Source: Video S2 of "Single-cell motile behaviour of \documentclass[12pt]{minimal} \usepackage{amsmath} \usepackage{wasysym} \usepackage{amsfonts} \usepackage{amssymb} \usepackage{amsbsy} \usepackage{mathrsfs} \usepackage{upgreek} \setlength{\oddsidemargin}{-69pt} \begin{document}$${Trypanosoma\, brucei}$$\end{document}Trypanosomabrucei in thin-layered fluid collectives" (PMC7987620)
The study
The authors place drops of concentrated procyclic (tsetse fly stage) Trypanosoma brucei on 0.4 % agarose gels. The colonies spread over the gel surface in finger-like projections. A downscaled version of this social motility assay is used to track individual cells inside the crowd.

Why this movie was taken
It follows one example cell in a projection tip. About 0.3 % of the cells are AnTat 1.1 expressing the red fluorescent protein tdTomato (bright, shown in grey); the rest are unlabelled wild type. Fluorescence and phase contrast are recorded together at 27 °C with a 20x objective. Single panel; the projection tip points to the upper left. A line drawn over the image is the track of one cell, coloured by instantaneous speed from blue (0) to dark red (25, in µm/s according to the paper). The original recording was 15 min at 4 frames per second; how the movie frames were sampled from it is not stated. No clock or scale bar is visible.

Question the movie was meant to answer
How does a single trypanosome move within a projection tip, where does it go, and how does its speed vary with position?

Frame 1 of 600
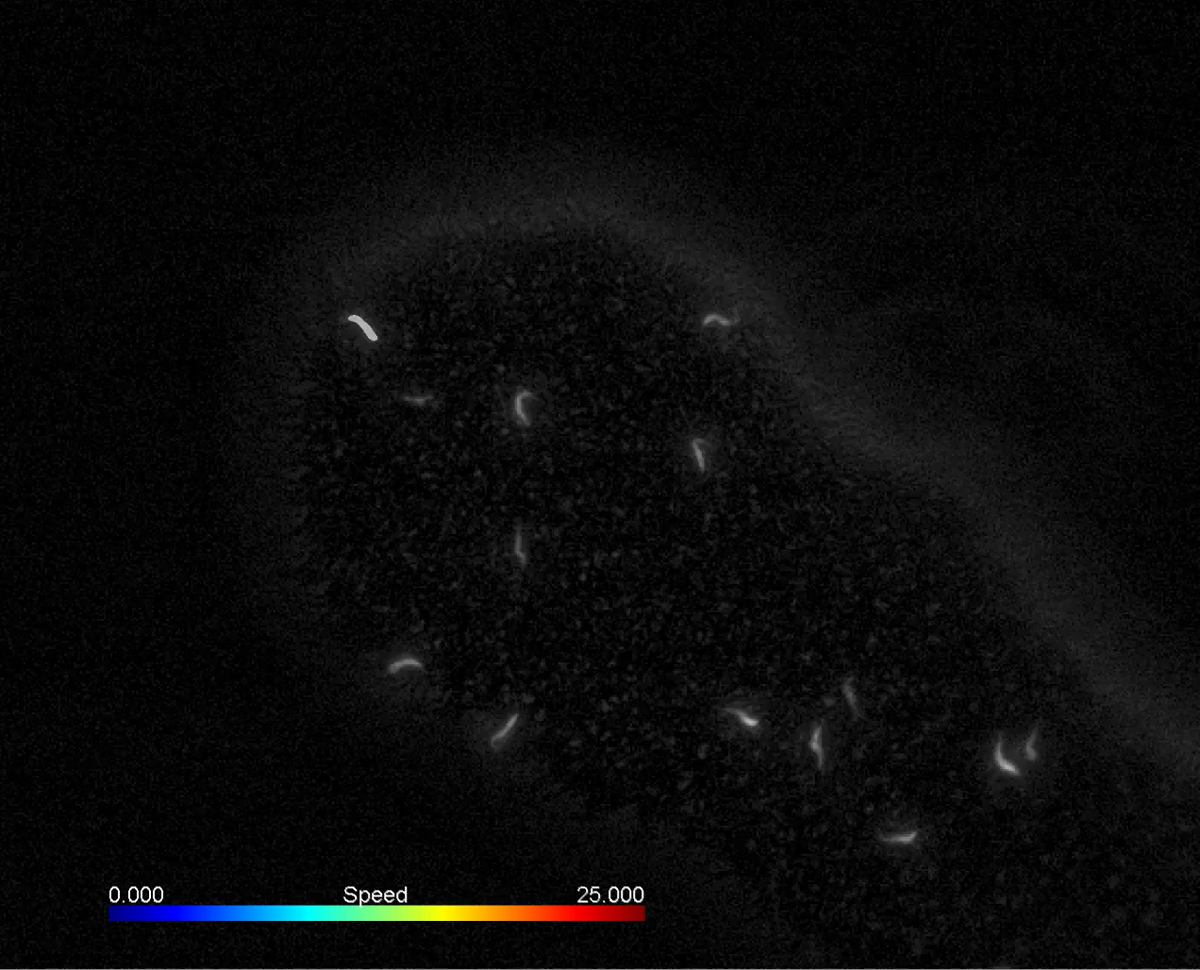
The projection tip is a thin fluid film packed with procyclic trypanosomes, the form that lives in the tsetse midgut. Each cell is a slender swimmer with one flagellum attached along its body. From other work, waves running from flagellar tip to base pull the cell forward, flagellum first, while reversed waves make it tumble and reorient (PMC9536576). Surface tension at the film edge probably holds the swimmers in, so the finger can advance only as the fluid boundary moves. The experiment asks whether a cell stays at the advancing front or roams through the crowd, and whether its speed depends on where it is.

The tip is already crowded, and it is ordered at its edge: unlabelled cells give the interior a fine grain with no common direction, but along the rim they lie side by side across the edge, like a fringe. A densely labelled colony edge from the same study shows this fringe cell by cell. Probably each rim cell has swum outward until the film edge stopped it. About 14 tdTomato cells are visible, which at 0.3 % labelling implies roughly 4,000 to 5,000 trypanosomes in view. They are curved, hooked or nearly straight, consistent with bodies bent by flagellar beating, and they show no shared heading. One especially bright cell lies at the leading edge, tilted outward, and is probably the tracked one, but no track is drawn yet, so its speed is unknown.

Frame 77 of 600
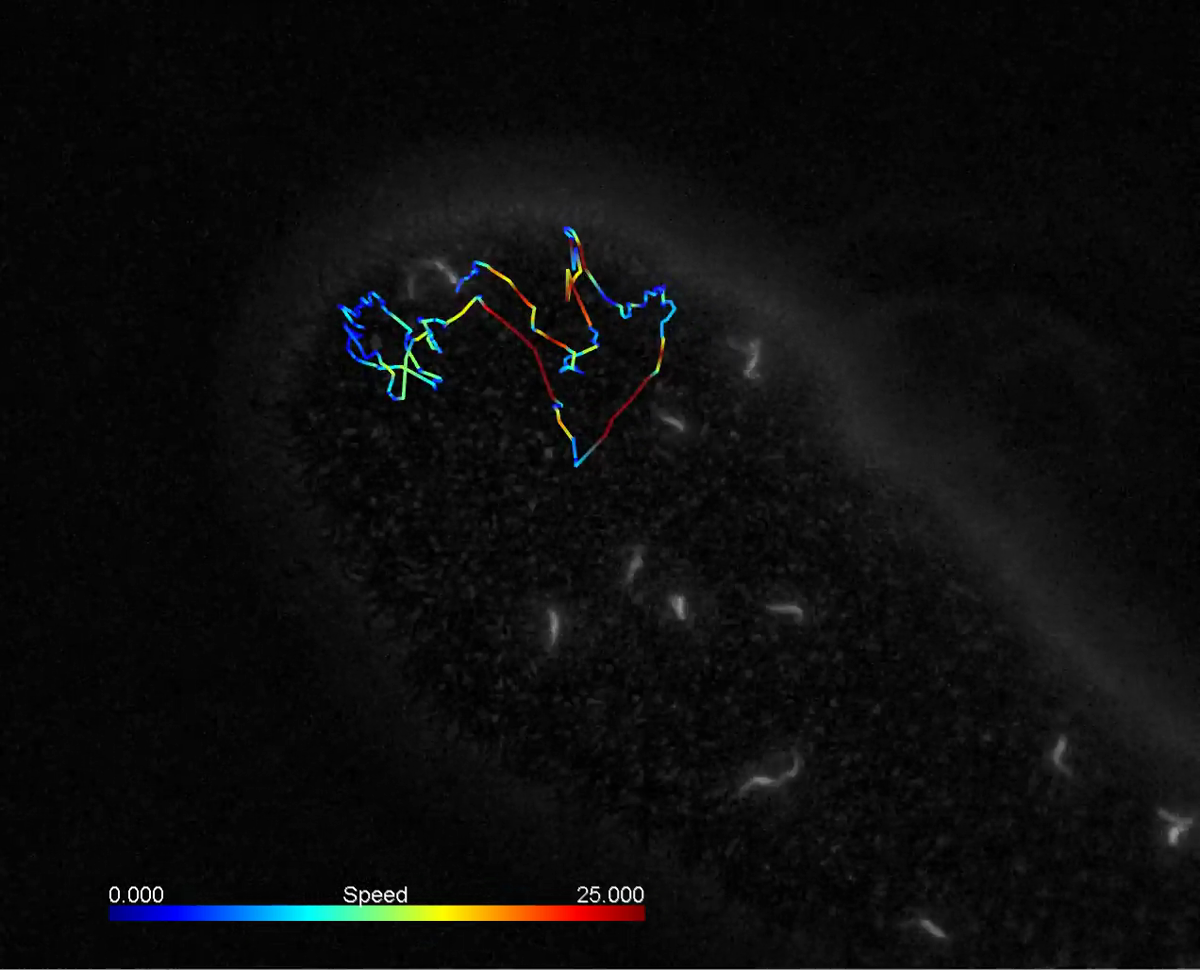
The tracked trypanosome roams through the crowd instead of holding the front, alternating slow, winding movement with fast, straight runs. The bright cell at the leading edge is the tracked one. At first it lies across the rim with its body pointing outward, like its unlabelled neighbours, and barely moves, which fits a cell that swims against the film edge and cannot cross it. It then loops there at low to middling speed, so this front site takes up about half of the interval. It escapes inward at about 25 µm/s, near the top of the scale, slows at a sharp turn, and runs equally fast to the side margin. There it slows again and creeps along the edge, then shuttles in and out before heading back toward the tip.

Fast runs therefore cross the interior, while slow stretches occur at the rim and at interior turns, so position alone does not set speed. The long runs suggest sustained tip-to-base beating, and the turns suggest tumbling or collisions, though the beat is unresolved. Other labelled cells also change places while the rim barely moves, so this roaming does not immediately advance the finger.

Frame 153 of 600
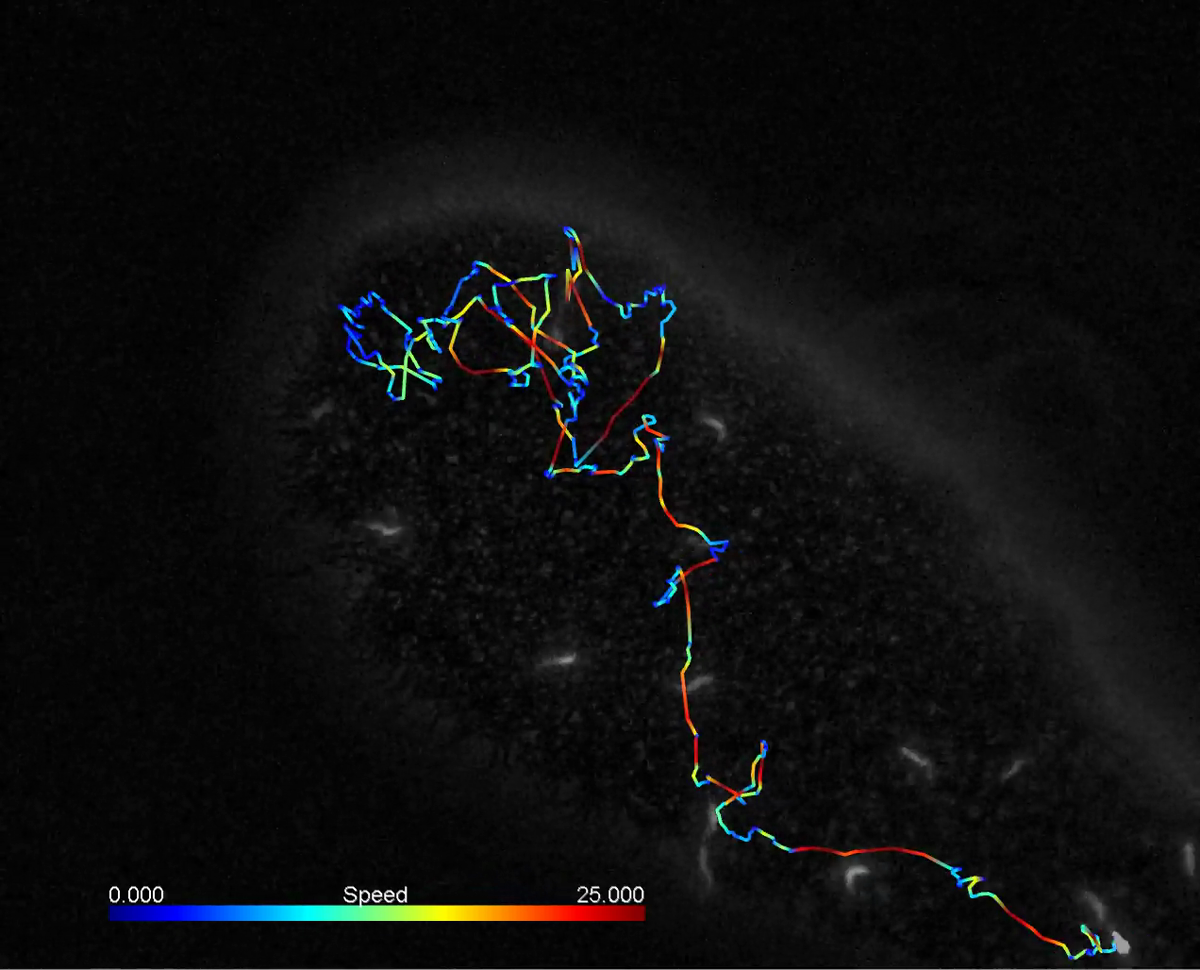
The tracked trypanosome now leaves the front and travels back along the finger toward the colony, as far as the rear of the view, so one cell can exchange between the front and the crowd behind it. It first makes another loop just behind the front and lingers in a slow, tangled patch. It then works rearward through a series of runs, many at about 20 µm/s or more, broken by slow, jagged turns and short reversals of course. The last slow turn before its final dash lies near the side margin, but the earlier ones lie well inside.

Those interior stops show that the film edge is not needed to slow it. Collisions with packed neighbours or brief beat reversals probably reorient it, while sustained tip-to-base beating would drive the runs. Fluid flow is an unlikely carrier, because other labelled cells do not stream back together and some still occupy the tip. The retreat may be chance persistence between turns rather than directed migration, and one track cannot separate these. The leading face stays where it was despite this cell's departure, although the shoulder beside it may have crept outward by about half a body length.

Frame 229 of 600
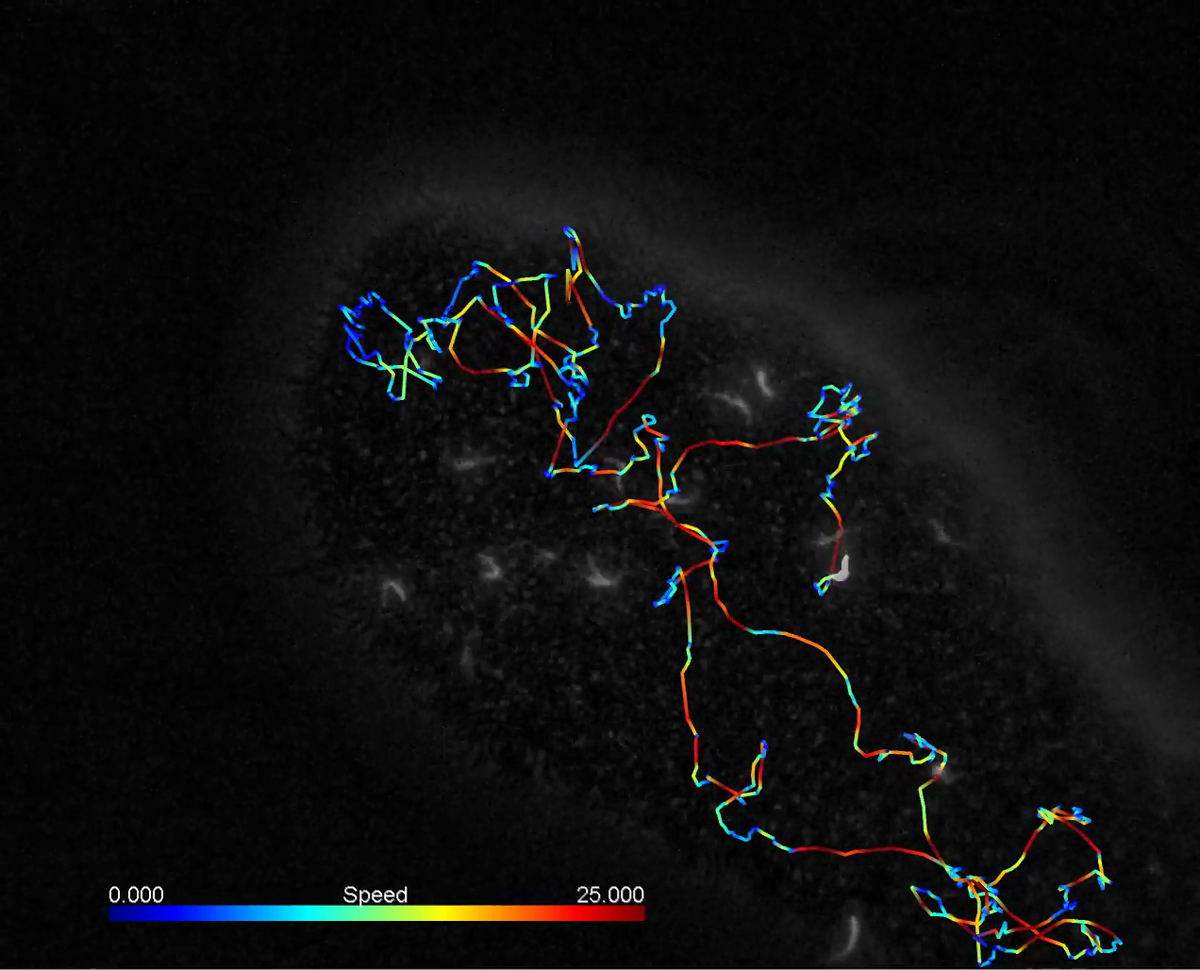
The tracked trypanosome reverses its retreat and swims back into the tip, so the crowd behind the front is neither a trap nor a one-way exit. It first loops through the rear of the view, mixing fast crossings with slow, knotted stops. It then heads forward in long runs, mostly about 15 to 25 µm/s, along a largely new path. After a short spur and a reversal in mid-tip, it dashes to the side margin, where it noses outward against the rim close to another labelled cell lying across the edge. It slows into a tangle there for roughly a fifth of the interval, then turns inward again.

The round trip fits runs separated by random reorientation better than steady migration to the front or colony, though one cell cannot exclude a weak bias. The marginal tangle suggests that the boundary or local crowding promotes turning, since the later escape shows that the cell was only held temporarily. The leading face has barely moved.

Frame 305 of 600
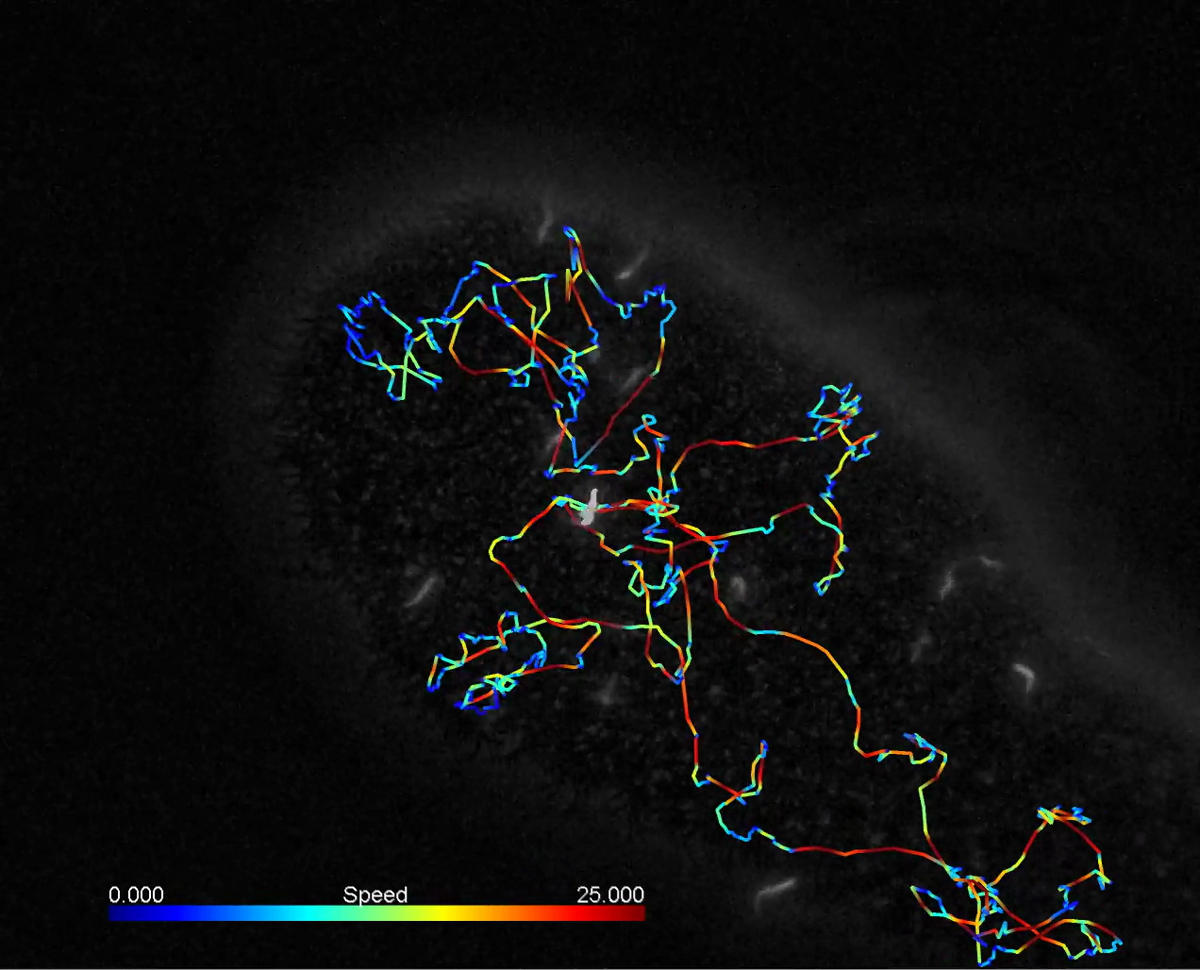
The tracked trypanosome crosses almost the whole width of the finger, reaches the margin opposite the one it just left, and then returns to mid-tip. It first runs inward at up to about 25 µm/s, turns sharply, and doubles back into a slow knot of turns. A short loop rearward then gives way to another fast run toward the far margin. There it makes narrow, winding loops, mostly slow but broken by brief faster stretches, before escaping inward in two runs separated by a turn.

The mid-tip knot lies where the cell earlier ran fast, so no fixed obstacle need explain the slowing. Passing neighbours or brief beat reversals are more likely, though neither is resolved. Slowing near both sides supports a boundary effect, probably deflection by the confining film edge, but again without permanent capture. Roaming therefore links both margins through the interior, and the front still shows no clear advance.

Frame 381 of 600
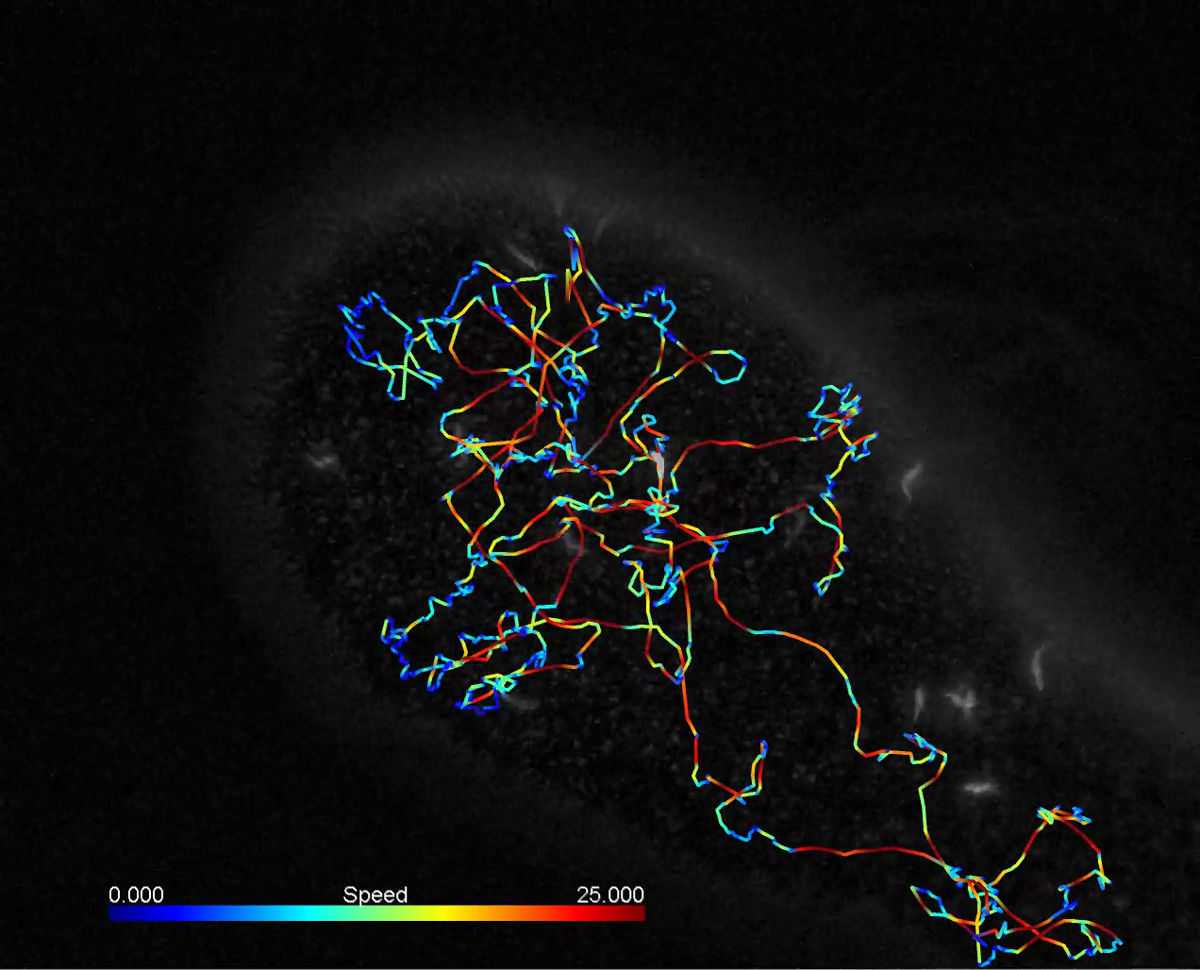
The tracked trypanosome works forward again, to one shoulder of the tip, then turns back into mid-tip, so it mixes among flanks, front half and interior instead of keeping to one zone. It first circles through mid-tip, mostly in fast runs, and runs back to the side margin it had recently left. There it drops to low speed and creeps jaggedly along the edge, near its earlier loops, before working forward. After a tight knot of turns in the interior, it makes fast runs to the shoulder where it had first met the side margin, slows briefly where it had also been slow then, hooks around and swims back. It never reaches the leading face.

The repeated slowing at these peripheral sites strengthens the case for a boundary effect, probably through confinement or crowding that deflects the flagellum. The interior knot, where the body looks compact, is compatible with tumbling. Meanwhile the leading face has begun to advance, by roughly half a body length in this interval. Because this cell is behind it throughout, the push must come from other cells or from fluid entering the tip.

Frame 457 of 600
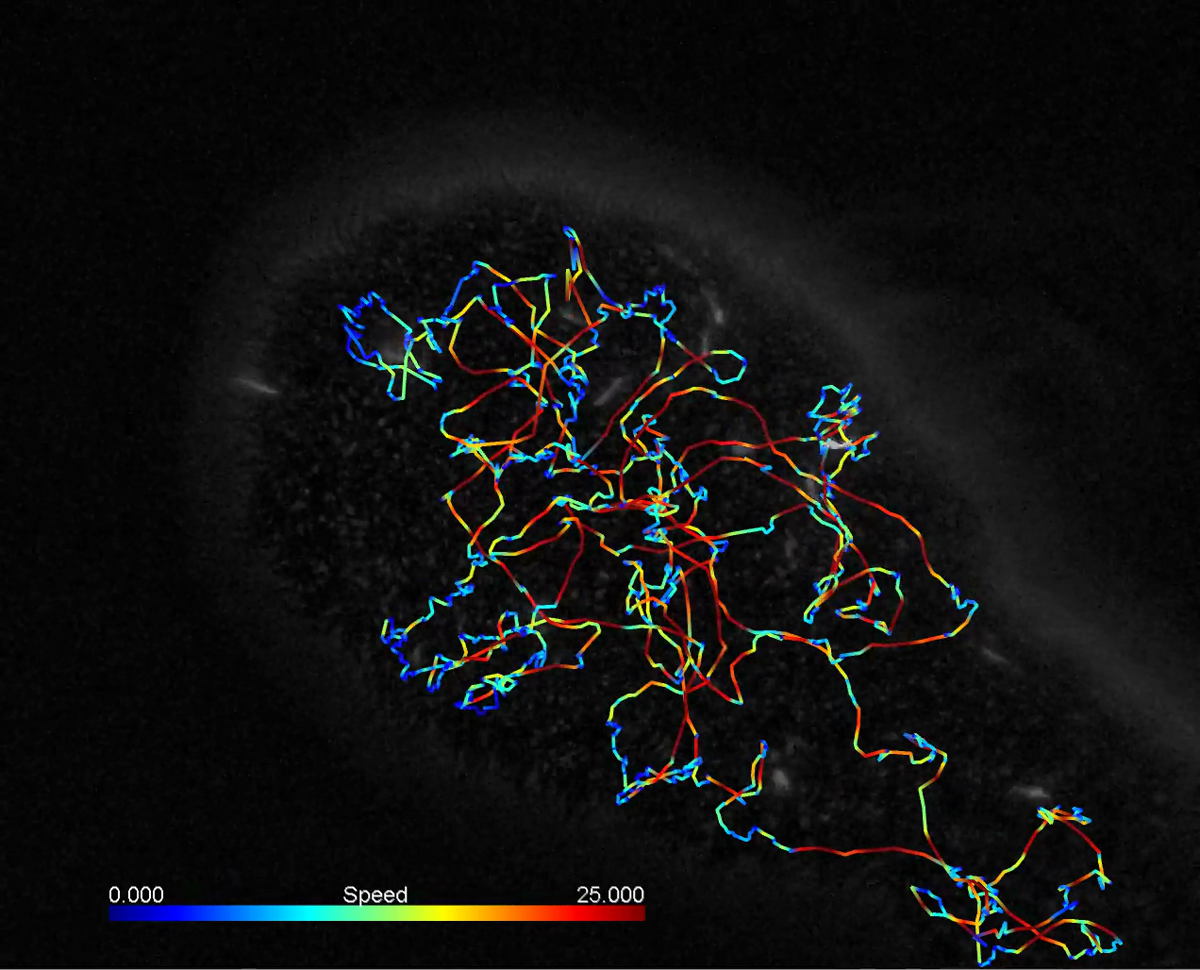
The tracked trypanosome keeps exploring, now mainly the flanks and rear half of the tip, and it links them by long runs through the interior. It swims back from mid-tip to one side margin, where it slows into a jagged stretch and creeps back and forth along the inner border of the rim. It then loops back through the interior at high speed. A further run carries it across toward the opposite flank, where it turns sharply about one to two body lengths short of the rim and leaves fast. It circles through mid-tip and sweeps outward again along broad arcs near 20 to 25 µm/s, then hooks around slowly before reaching the side margin where it tangled earlier.

The contrast is informative: contact with one edge brings slow creeping, while the turn made short of the other costs little time. Contact with the rim, or the dense fringe of cells there, probably matters more than merely being on the flank. The smooth arcs suggest sustained tip-to-base beating with little interruption. The front keeps advancing slowly while this cell is away, and labelled cells now lie beyond the loop it traced at the start, so the advance does not depend on its staying there.

